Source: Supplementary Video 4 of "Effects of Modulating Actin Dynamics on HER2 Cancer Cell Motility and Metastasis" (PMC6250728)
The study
The authors treat cultured human cancer cells that overexpress the receptor HER2 with mycalolide B, a marine toxin that severs and caps actin filaments, and test what it does to cell growth, movement, invasion and metastasis.

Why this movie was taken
It is the vehicle control (1% DMSO, no toxin) for the invasion assay; a companion movie shows toxin-treated cells. SKOV3 human ovarian cancer cells were grown to about 90% confluence in a 96-well plate, a scratch was made through the layer with a wound-making tool, loose cells were removed, and the wound was overlaid with 5% Matrigel, a gel of extracellular matrix. The images are phase contrast from an IncuCyte ZOOM system, in grey levels with no fluorescent marker. Single panel; the scratch runs horizontally across the field. The movie covers 24 h of treatment in 26 frames; the exact frame interval is uncertain (the methods say every 2-3 h, which does not match the frame count). No clock or scale bar is visible.

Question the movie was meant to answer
How do vehicle-treated cells at the wound edges behave under Matrigel over 24 h, and does the cell-free area change?

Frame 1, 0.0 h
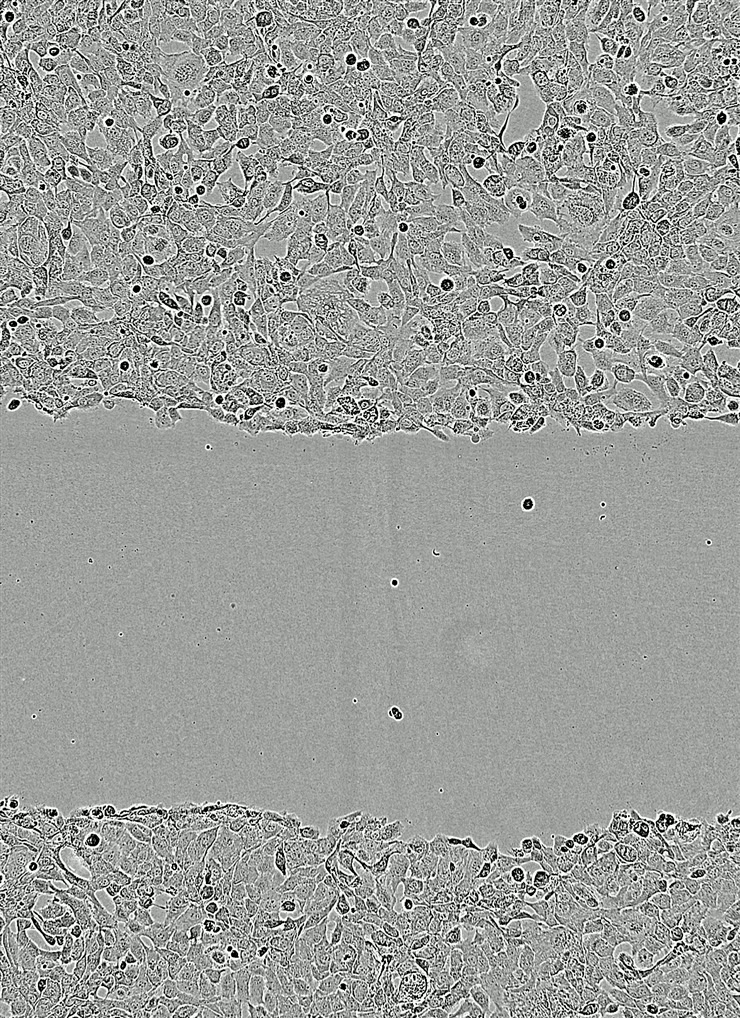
The SKOV3 cells form two facing sheets of HER2-overexpressing ovarian carcinoma cells, parted by a fresh scratch and covered by dilute Matrigel that phase contrast does not reveal. In other migrating cells, losing neighbours on one side frees that edge to polarise: Arp2/3-driven actin polymerisation pushes out lamellipodia, integrins grip the matrix, and myosin pulls the cell body forward. HER2 signalling through PI3K and Rac commonly strengthens this programme, and moving through a gel can also require squeezing or proteolysis. Mycalolide B would attack the actin filaments themselves; these cells receive only DMSO, so they show what intact actin turnover achieves.

At this moment the cells have been wounded but have barely responded. The margins are abrupt, and many border cells are small, crumpled and dense, probably compressed or damaged by the tool, with few broad lamellipodia facing the gap. The gap holds only debris and a few rounded, probably detached cells. Behind the edge, the cells are spread and polygonal or spindle-shaped, with small openings that fit about 90% confluence, and some are very large, possibly polyploid. Scattered round, dense cells could be dividing or dying; one frame cannot settle which.

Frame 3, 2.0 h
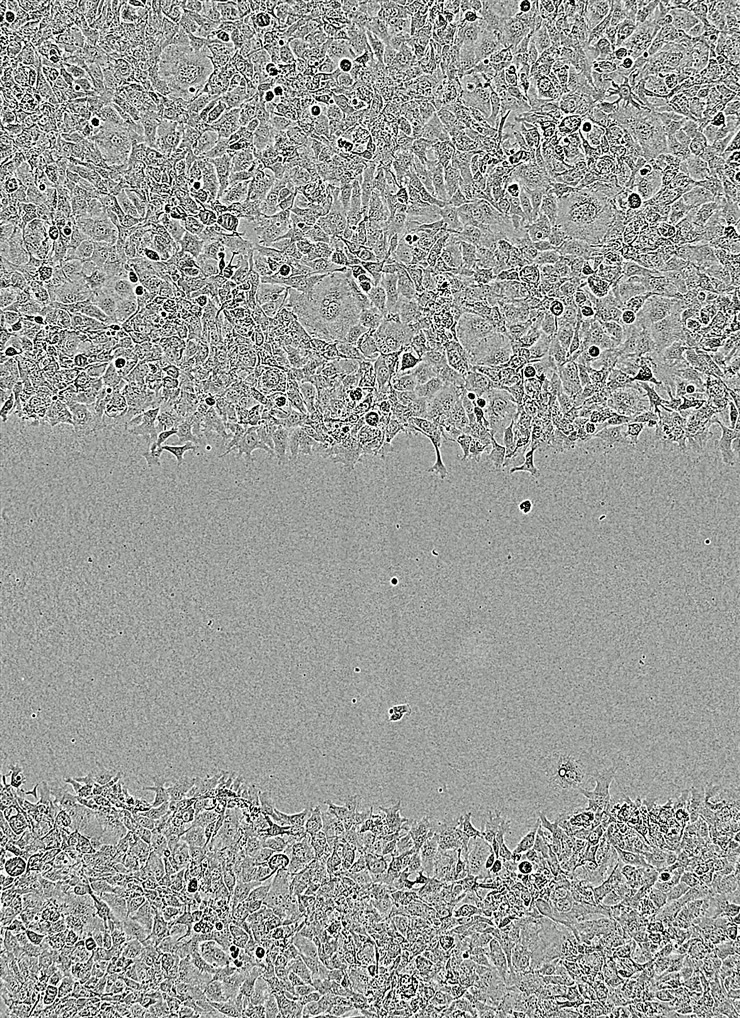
The wound-edge cells have begun protruding. Within the first hour most of the crumpled border flattens into thin lamellae, although stretches of the opposite margin are still ridged at 2 h. By 2 h both margins bear pointed, fan-tipped protrusions, and a few elongated cells reach well ahead of their neighbours while their rears stay near the sheet. So most border cells were probably compressed rather than fatally damaged. Such fast protrusion fits actin assembly at the free edge, gripped by new integrin adhesions, with little sign yet of whole-cell translocation. The cell-free area falls by only about 8%, mostly through spreading; two hours is too short for proliferation to contribute much.

Cells far behind the wound spread too: openings in the sheet largely fill, and a large, wrinkled cell flattens into a broad disc. This is therefore partly a general recovery, probably from washing and the Matrigel overlay, and not purely a response to the scratch. Near the opposite margin, a lone cell appears in the gap by 1 h and spreads out, probably a detached survivor that has settled.

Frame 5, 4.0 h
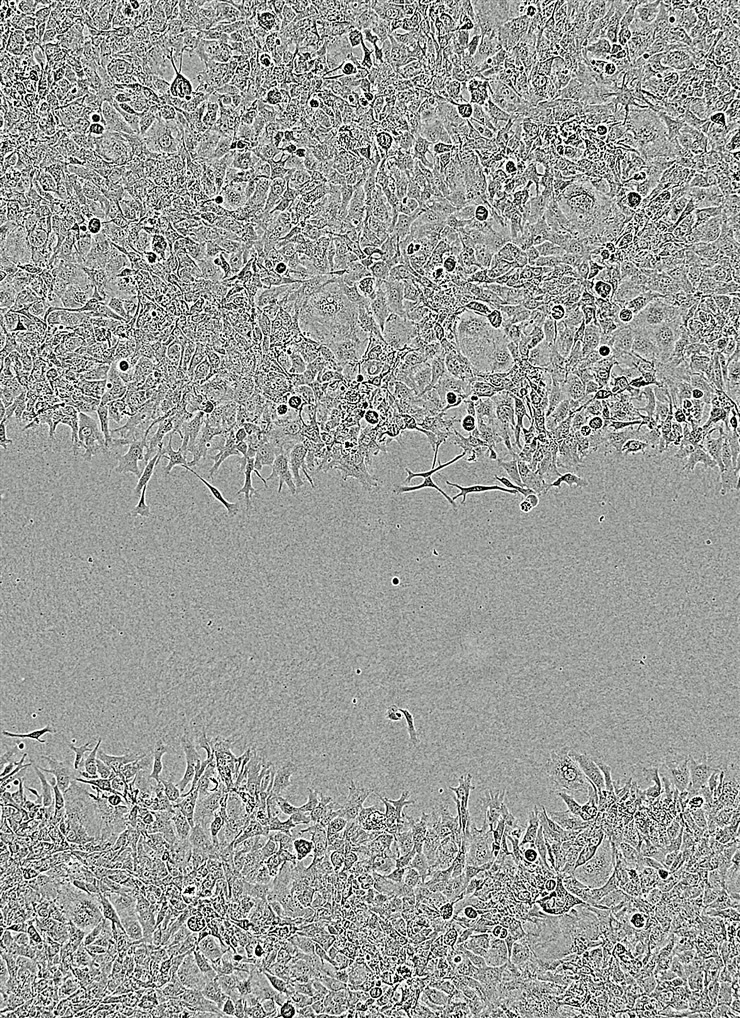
The wound-edge cells have moved from spreading to migrating, since whole cell bodies now follow their protrusions into the gap. Both margins advance modestly as uneven fronts of tapered cells, most still touching neighbours behind them. A few spindle-shaped cells run ahead on long, thin tails, and one beyond the opposite margin looks separate. This resembles mesenchymal migration, in which actin drives the front, myosin pulls the body, and slow release of rear adhesions stretches the tail. Phase contrast cannot tell whether they are degrading Matrigel or slipping beneath it.

Free space does not fully set their direction. A slender scout that pointed straight into the gap at 2 h has a forked tip by 3 h, and by 4 h it and its neighbours branch or lie along the margin, touching each other and a rounded clump. Weak cell-cell adhesion probably allows this wandering, while the broader front carries most of the closure.

In the gap, a compact clump now has an elongated cell beside it, so at least some apparent debris probably included viable cells. The lone spread cell is being reached by the advancing sheet.

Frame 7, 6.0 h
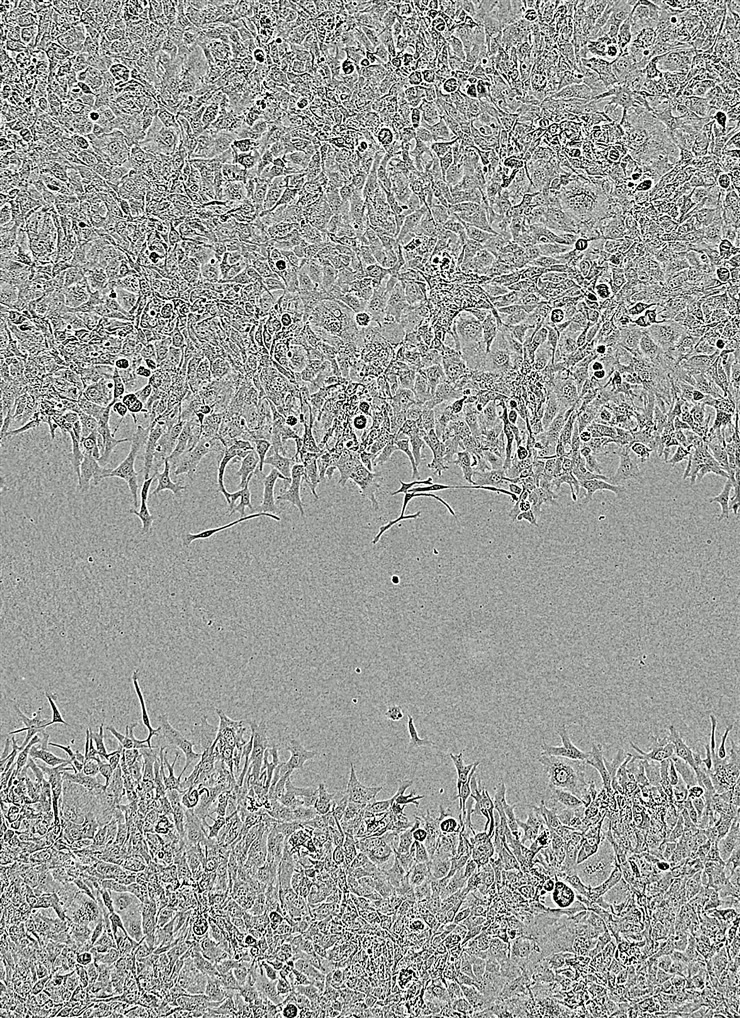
The sheets keep invading by coordinated but loose migration, and contacts do not reliably hold the leading cells. Both margins advance again, modestly, as ranks of tapered cells, and a new slender cell extends from the opposite margin. One scout has released its tail from the sheet and turned, now lying stretched along the margin with its broad end leading. It has probably re-polarised, assembling actin at a new front. The cell beside the gap clump has separated and sits nearer the closest sheet, so free space alone still does not direct it. The clump stays put.

Far behind the edge, several rounded cells carry a dark central bar, fitting a metaphase plate, and close round pairs resemble fresh daughters. So at least some rounded cells are dividing, although one cluster of fragments suggests death nearby. A large, angular cell behind the opposite margin also rounds up, possibly for mitosis. Division now adds some cells, but the front's advance still looks mainly migratory.

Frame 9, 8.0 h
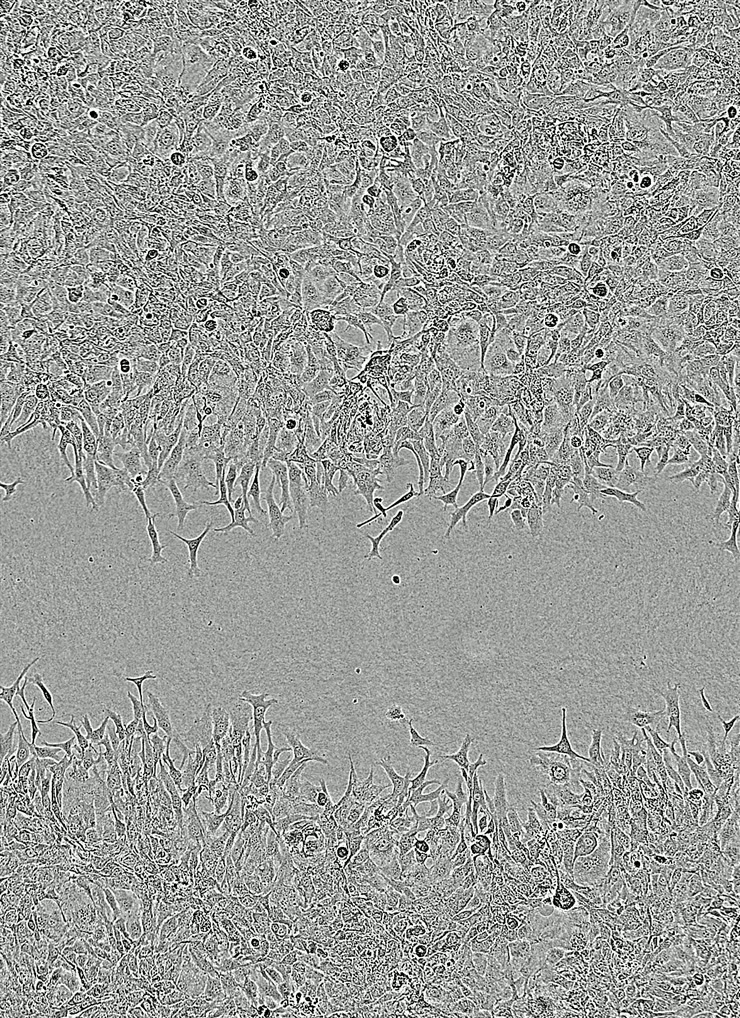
The sheets keep closing by migration, and the scouts show that polarity is repeatedly rebuilt. The cell that lay stretched along the margin draws in its tail and becomes a compact, three-pointed cell by 8 h, with arms toward the gap. The branched scouts likewise shorten, and a long leader opposite broadens into a T-shaped tip. Probably rear adhesions release, myosin pulls the tail in, and competing actin-rich protrusions test new directions. Behind them, tapered cells line up more nearly parallel to the advance, and the opposite sheet reaches the cell beside the clump.

Behind the first margin, most of a cluster of round cells disappears from view by 7 h, probably by flattening after mitosis. The one that remains was already round at 2 h and two-lobed at 5 h, so its two-lobed look at 8 h is poor evidence of cytokinesis; it may be arrested or dead. Not all rounding is productive: a round cell near the edge breaks into dark fragments, probably dying. Large cells nearby contract, opening holes spanned by taut strands. The large cell that rounded opposite shows no daughters yet, so its mitosis remains unproven.

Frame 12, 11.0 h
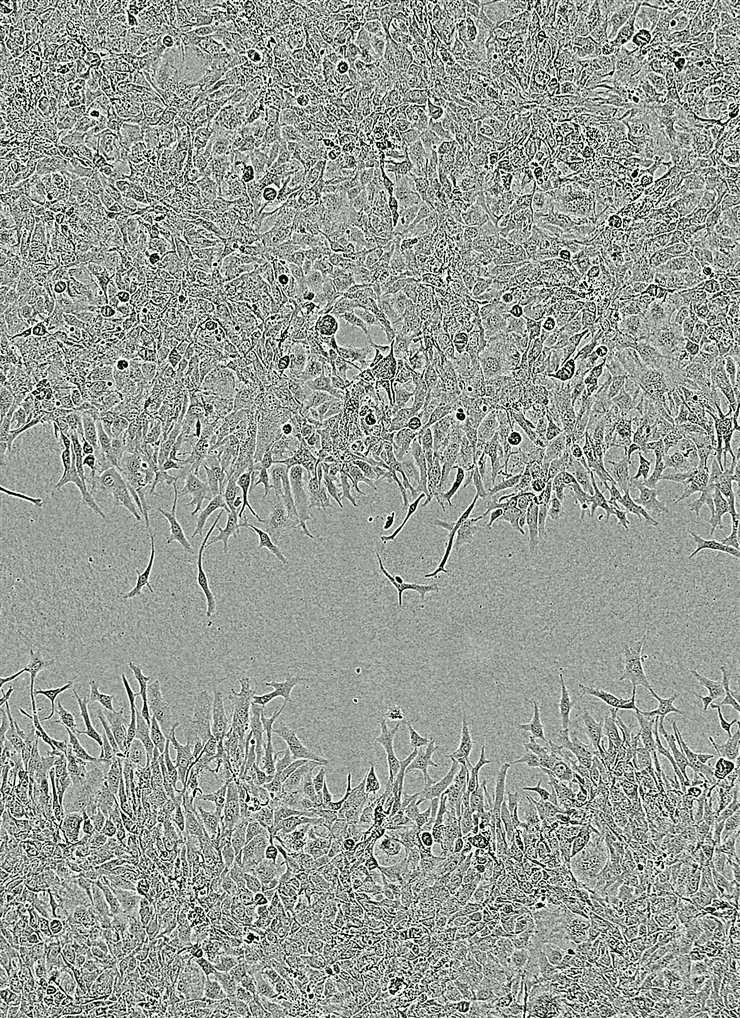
Leader cells are now outrunning the sheets behind them. From the first margin, two scouts stretch into long spindles with thin tails, while the bulk front gains little. Probably their actin-driven fronts keep advancing while rear adhesions release slowly. The opposite margin advances unevenly, with its recessed centre filling and cells to one side moving ahead.

One detached scout reaches the small dark body in the gap by 9-10 h and spreads beside it. By 11 h the body appears attached to it, and a second leader has extended toward the pair. Adhesion or engulfment could explain this.

Opposite, a second T-tipped cell, nearer the middle of the front than the long leader, rounds up at 9 h and is spread again by 10 h, fitting a quick mitosis, though I cannot resolve daughters; the long leader itself stays elongated. Round pairs and barred cells within the sheets also fit division. The large cell that rounded opposite becomes a lobed, granular cluster by 9 h and then disappears, leaving death or blebbing mitotic exit. Another round cell scatters into fragments, probably dying.

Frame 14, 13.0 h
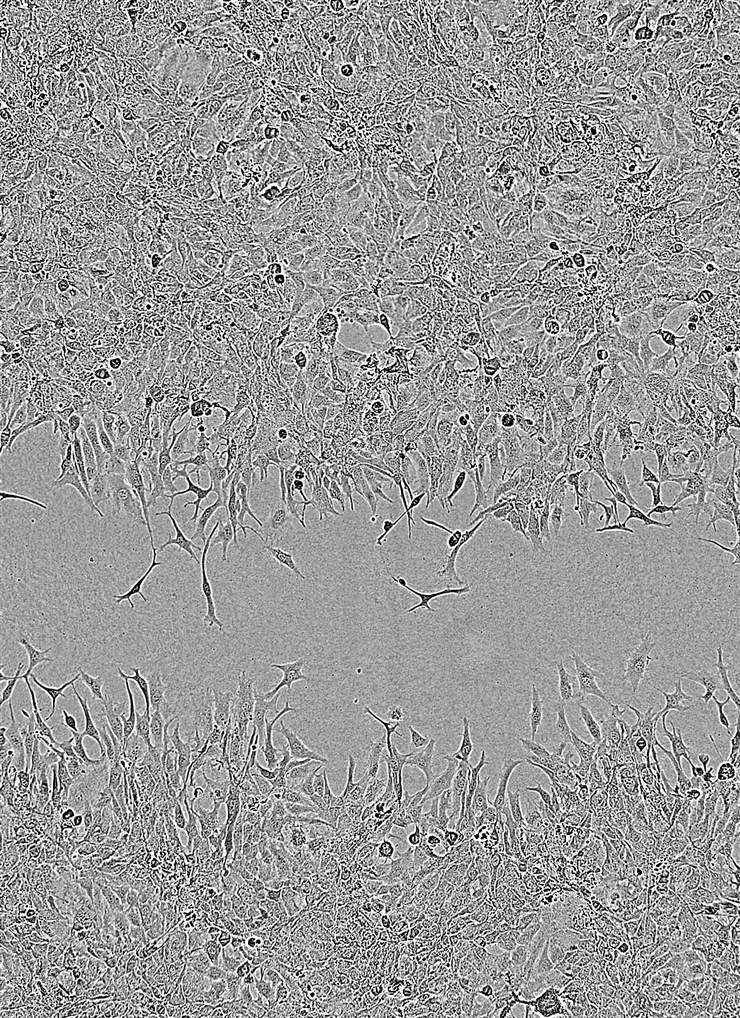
Leader cells now spend more effort reorganising than gaining ground, so closure slows. The first margin's bulk barely advances, and its longest leader gains little while its tip broadens into a fan. This probably reflects protrusion that rear adhesion or tail tension keeps from becoming cell-body movement. Several cells at the opposite margin still push forward, and one leader becomes a spread, isolated cell, apparently having released its rear contact.

The detached scout turns sideways: it extends along the gap, touches or nearly touches the neighbouring leader at 12 h, and has shortened its tail by 13 h. By then a round, banded cell on a thin arm sits near that leader's base, its long dense front is gone, and a flatter cell reaches along the same path. The leader has probably rounded for mitosis, although crowding prevents a certain match. The dark body stays at the scout's trailing end, favouring surface attachment over engulfment.

Behind the first margin, barred round cells and a possible paired-plate anaphase at 12 h support continuing division. Nearby, a dark, contracted cell becomes ragged beside a persistent opening, suggesting damage or death.

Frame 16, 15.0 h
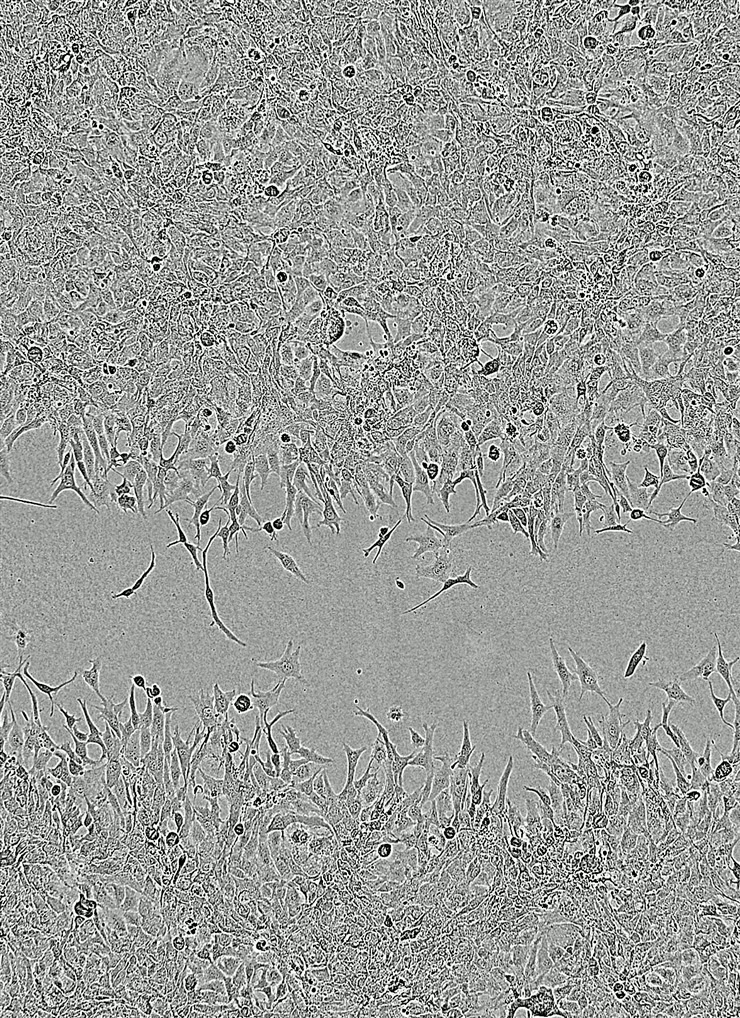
The leaders now convert stored stretch into movement, while the sheets behind them gain little ground. From the first margin, one scout lets go of its long tail and becomes a free, compact spindle, fitting rear-adhesion release and myosin-driven retraction. The longest leader replaces its fan with a tapered tip and pushes obliquely toward a spread cell from the opposite sheet, narrowing the gap there without touching. The earlier detached scout repositions without the small dark body, which is left behind from 14 h; this strengthens surface attachment over engulfment.

Protrusion is reversible. The broad, isolated cell ahead of the opposite margin contracts into a dense spindle by 15 h, and another at that front lets go of its tail and shrinks to a small, granular round cell; stress, death or mitotic rounding could explain either. The round, banded cell beside the detached scout is replaced by spread cells at 14 h, and rounded and paired cells now appear at both fronts, so leading cells probably divide too, briefly pausing migration. Behind the first margin, the ragged cell breaks into fragments by 14 h, supporting death, and its opening persists.

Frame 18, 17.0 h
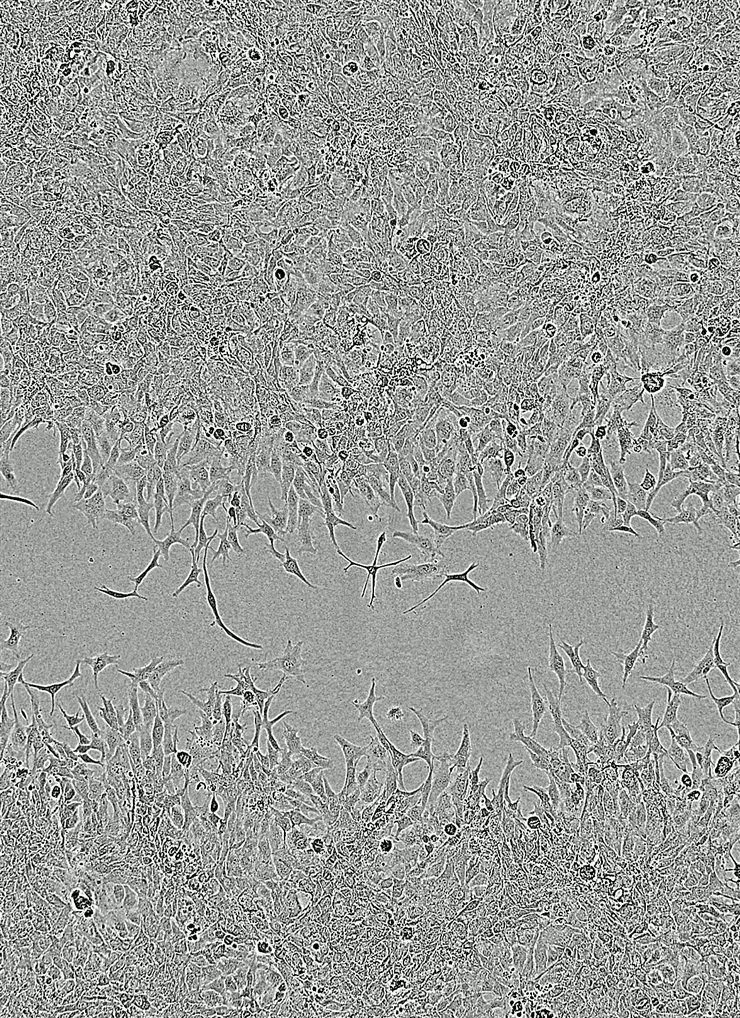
The cells at the wound are rejoining into loose, branching chains, and rounded cells are returning to migration. Neighbours catch up with the free scout from the first margin and touch it end to end. Near the middle of that front, a compact cell or pair becomes a cross of long arms that reaches other cells, probably through competing actin-rich protrusions. The longest leader's tip bends along the gap just short of the spread opposite cell, while its body hardly advances. Closure stays slow, although re-spreading recovers a little ground.

The dense spindle ahead of the opposite margin re-spreads by 16 h and is two linked cells by 17 h, favouring division over death. Round cells at that front also flatten. The small granular cell lengthens and regains a thin margin by 17 h, so it had probably retracted for a time rather than died.

Behind the first margin, the opening I called persistent largely fills by 17 h, as the large rounded cell beside it disappears from view; re-spreading or neighbour spreading could explain this. Another large cell rounds up by 16 h on radiating strands, probably retraction fibres, fitting mitosis or stress.

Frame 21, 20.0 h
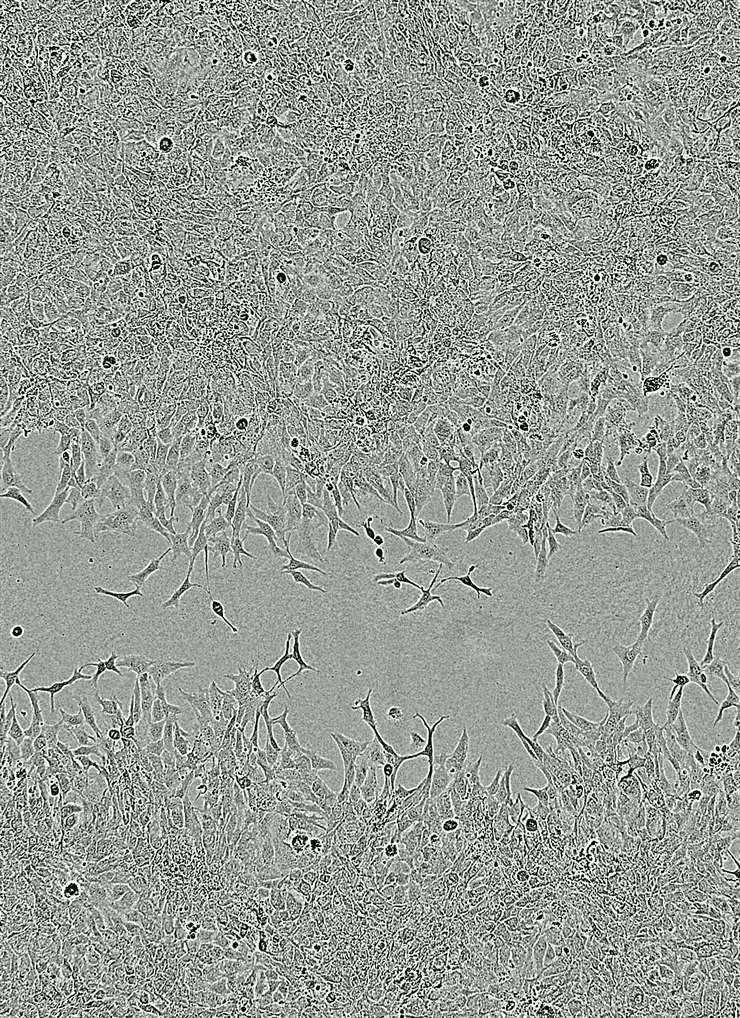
The leaders are pausing to round up or retract, so invasion slows even though actin-dependent shape change continues. The opposite cell facing the longest leader shrinks to a dark sphere by 19 h and is replaced by two slender cells by 20 h, fitting a division. No contact with the leader is resolved. By 20 h the leader's tail has thinned to a thread still reaching back to the sheet, its tip has shortened, and its body is dense and compact in its former position. A retained thread with an unmoved body fits early mitotic rounding, in which adhesions shrink but retraction fibres keep the cell anchored (PMC9106588), though simple retraction is possible.

The long-armed cross collapses into two compact bodies by 18 h. By 20 h three dense bodies lie in a row and one has put out new arms, so at least part of it is recovering. A free spindle from the first margin contracts at 18 h and is two cells by 19 h; a spread cell beside the detached scout contracts by 19 h and slender cells occupy its place by 20 h. Both suggest division. The once-granular cell near the opposite margin spreads into a star by 19 h and becomes a smooth sphere at 20 h.

Behind the first margin, the large round cell on strands becomes granular, then small and ragged. That favours death or failed mitosis. Both bulk fronts barely advance, and the gap remains open.

